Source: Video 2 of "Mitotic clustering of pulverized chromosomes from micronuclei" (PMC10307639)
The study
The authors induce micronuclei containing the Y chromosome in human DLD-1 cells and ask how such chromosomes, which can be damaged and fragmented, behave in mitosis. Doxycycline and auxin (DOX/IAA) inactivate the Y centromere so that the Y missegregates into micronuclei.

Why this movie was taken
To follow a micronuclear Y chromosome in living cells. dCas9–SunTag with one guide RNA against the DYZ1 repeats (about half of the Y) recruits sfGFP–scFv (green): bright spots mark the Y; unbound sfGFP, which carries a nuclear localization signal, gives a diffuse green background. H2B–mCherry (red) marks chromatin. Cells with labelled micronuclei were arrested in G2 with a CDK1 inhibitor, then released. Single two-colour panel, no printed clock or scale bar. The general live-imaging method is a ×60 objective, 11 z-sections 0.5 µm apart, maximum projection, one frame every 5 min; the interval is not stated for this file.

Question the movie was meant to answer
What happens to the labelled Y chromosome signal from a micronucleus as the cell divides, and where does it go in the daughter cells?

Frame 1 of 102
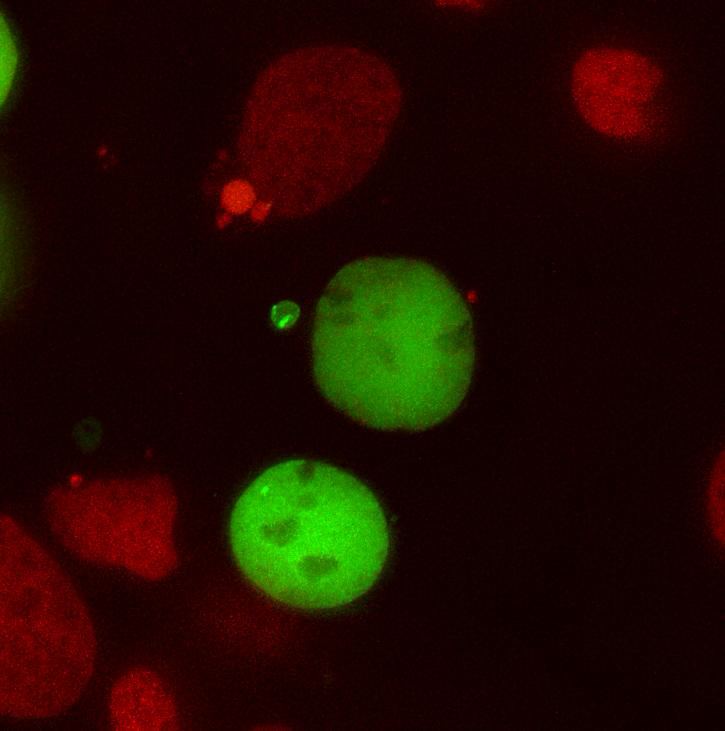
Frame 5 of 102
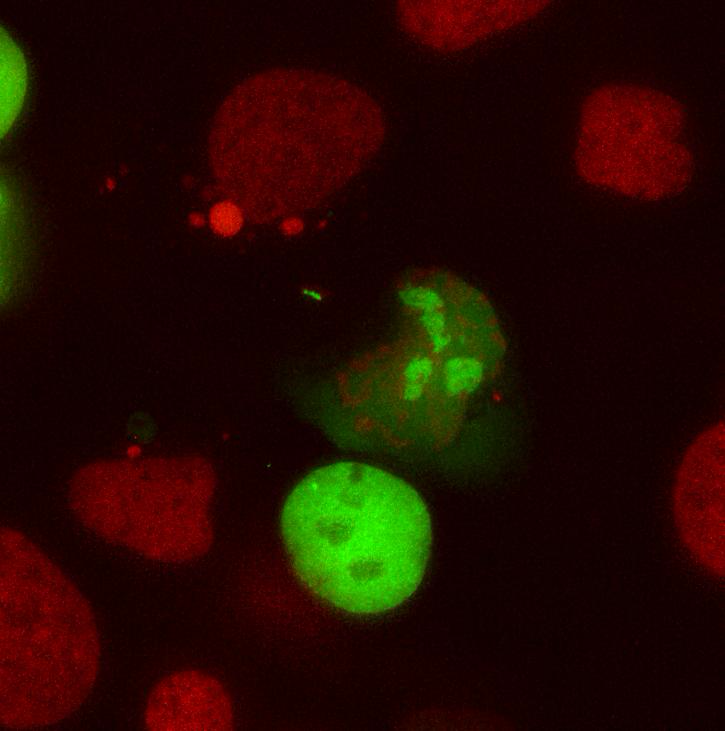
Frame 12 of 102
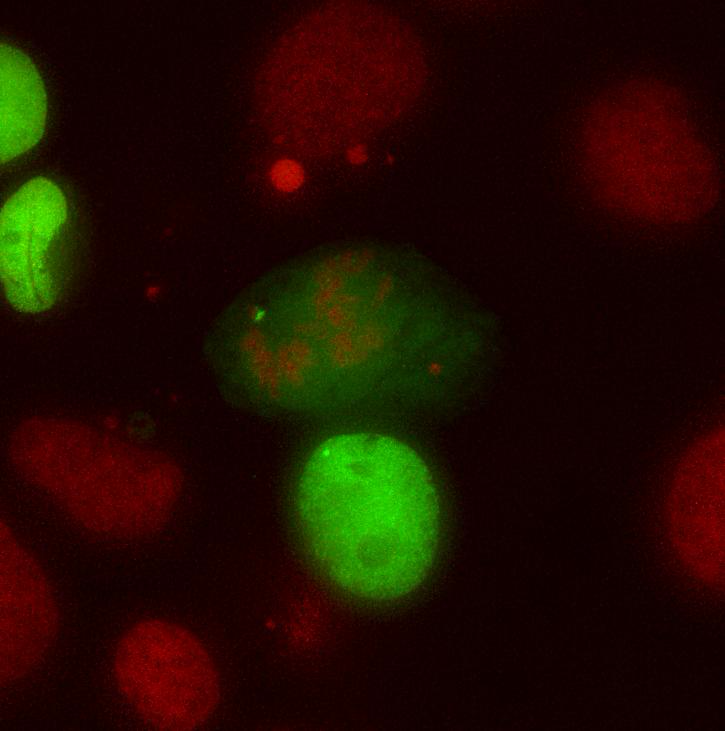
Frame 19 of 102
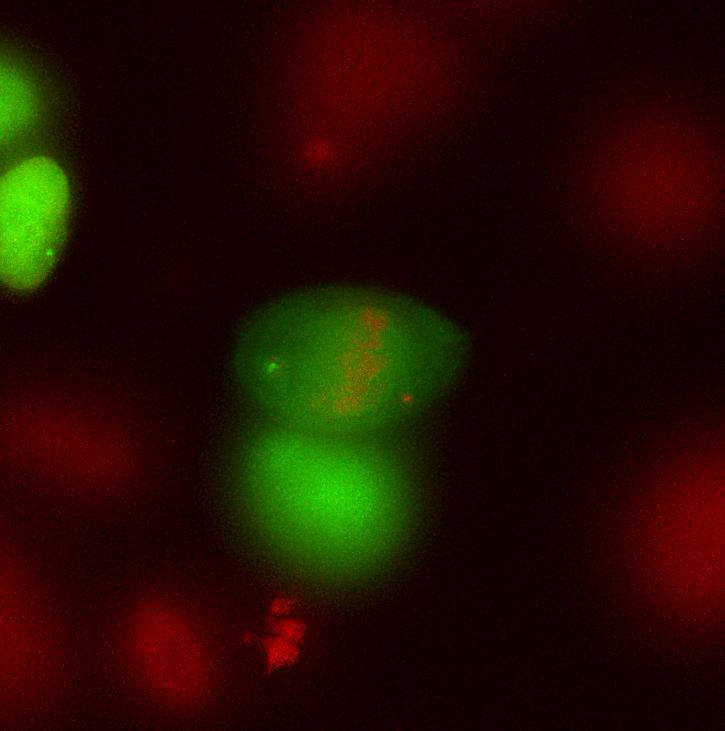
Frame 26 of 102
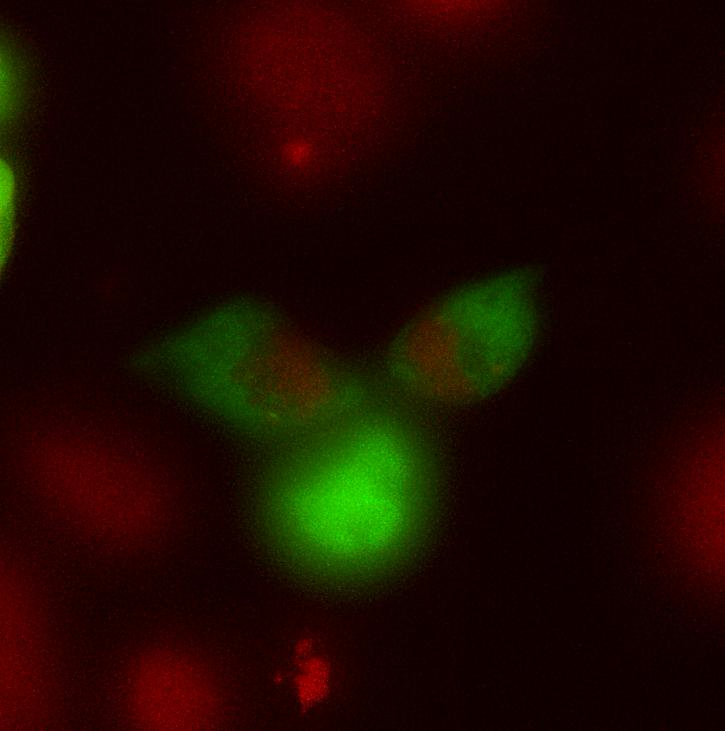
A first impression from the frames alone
Possible very long mitosis in a neighbour, ending in chromosome segregation. Seen: an out-of-focus H2B haze lies here from frame 1. It sharpens into a ragged, blocky, condensed H2B clump with small outlying pieces by frames 12-35. Pieces recur at nearly the same edge position around frames 44-53 and 64-70. Scattered condensed chromosomes show at frame 73, a bar at 74, and an anaphase-like wedge by 76 that later rounds into a small nucleus. The notes follow this mitosis only from about frame 74. If all of this is one cell, it stayed in mitosis for tens of frames before segregating, while the middle cell went from envelope opening to anaphase in about 17 frames with the Y unaligned. Inference: outlying chromosomes with working kinetochores may have kept the checkpoint on here, while the centromere-inactivated Y in the middle cell was ignored. The H2B clump leaves the field for part of the interval, so identity is not proven; it could be a dying cell followed by an unrelated mitosis.

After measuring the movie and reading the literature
Apparent marathon mitosis is probably two different cells
A ragged red clump that seemed to be a cell stuck dividing for hours behaves like a rigid, probably dead remnant, and the division seen later at the same spot is best read as a different cell, although the crop hides the moment that would prove it.

The test that would settle this, unbroken tracking in the uncropped stack, cannot be run. What follows is one clump in one movie.

The first reader saw condensed chromatin at the bottom of the field on and off from frame 1 to 76 and asked whether a neighbour spent hours in mitosis before dividing. The sightings are real, but the chain joining them is not supported.

The early object is a small ragged clump with a satellite. Its apparent condensation at frames 11-16 is largely a focus change: when focus returned to the attached nuclei for one frame (17), the clump blurred, then came back at 18. It sits above the attached cells, as a rounded or detached cell would.

The best test is movement, because live mitotic chromosomes reshuffle every few minutes. After size matching, alignment and high-pass filtering, three of three live mitoses (this movie, Videos 3 and 4) keep a frame-to-frame similarity of 0.49-0.57. The clump keeps 0.90, near the one dead cell available (0.95). Blurring all of them keeps the gap; adding noise lowers the clump to 0.73, still higher. At frames 45-52 the edge-cropped clump gives 0.89, while later chromosomes at the same edge give 0.49 and 0.65, from only two and three pairs. The clump also covers about half the area, or less, of the late chromosome bar, although that bar is cut by the edge.

The late object shows loose rods at 64-66, shifting rods at 70-73, a bar at 74, a separated mass at 76 and two daughter nuclei by 82-91. It is a mitosis whose start lies outside the crop.

Several results do not help this reading. The two objects occupy nearly the same spot, are never seen side by side, and are separated by unseen frames; integrated red partly overlaps. One neighbour in Video 4 may also have a long mitosis. I give one continuous cell about 8%, and a dead or dying cell followed by another cell's division about 85%. Death is inferred; no marker was imaged.

The proposed mechanism, a checkpoint that ignored the inactivated Y but noticed stray chromosomes elsewhere, is untested. The middle cell reaches anaphase at 85 min. PMC9066052 reports raised Mad2 and Bub1 on misaligned chromosomes and scored the DLD-1 Y system, against the premise at least for an intact Y.

The source paper's passages and figures that I read do not treat this neighbour or mitotic duration. Nothing new remains, and the lead should be closed.

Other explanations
R1. One cell arrested in mitosis and then segregating (first reader), about 8%. For: place, condensed chromatin, rounded height. Against: rigidity until frame 52, area deficit, loose rods within about 8 frames of the last compact view.
R2. The clump is a cell that died in mitosis rather than in interphase, followed by another cell's mitosis. A version of the two-object reading; frames 1-10 are out of focus, so not separable.
R3. Focus artefact or other, about 7%. Focus explains the apparent condensation at 11-16 but not the stable internal structure at 18-30.
Mechanism claim, that the checkpoint ignored the inactivated Y but noticed outlying chromosomes elsewhere: untested, no reporter here. PMC9066052 scored Bub1 and Mad2 on misaligned chromosomes in RPE-1 and the DLD-1 Y system and reports about four-fold higher levels than at aligned ones; this argues against the premise for an intact Y, not for a pulverized one. Fig. 1c marks the middle cell's anaphase at 85 min, not evidently fast.

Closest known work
PMC9066052 (opened in passages): chromosomes outside the spindle area delay mitosis through the checkpoint (RPE-1 median 66 min against 27 min), with Mad2/Bub1 also scored in the DLD-1 Y system. Same: the DLD-1 Y model and misaligned chromosomes with delay. Differs: cohorts and reporters, against one doubtful neighbour here. Nothing is left as new.
PMC10307639 (source, opened): daughter-cell death in Fig. 4k; does not treat this cell.
PMC4868679, PMC9520339, PMC7098889 (not opened, abstracts): death or slippage after drug-induced mitotic arrest; same general fates, different cause.

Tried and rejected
Position relative to the lower green cell and neighbouring nucleus: cells migrate and the spots overlap, so it does not decide. Whole-frame drift registration: the crop follows the middle cell. Search for leftover haze of the clump after frame 66: blurs at 67-69 look like defocused chromosomes and none is clear after 76, so neither found nor excluded. Unmatched-size self-similarity replaced by matched-size, high-pass tests with blur, noise and same-spot controls. Integrated intensity: limited by saturation, cropping and background, and partly overlapping. Focal plane as proof of identity: dropped, since a rounded cell can settle.

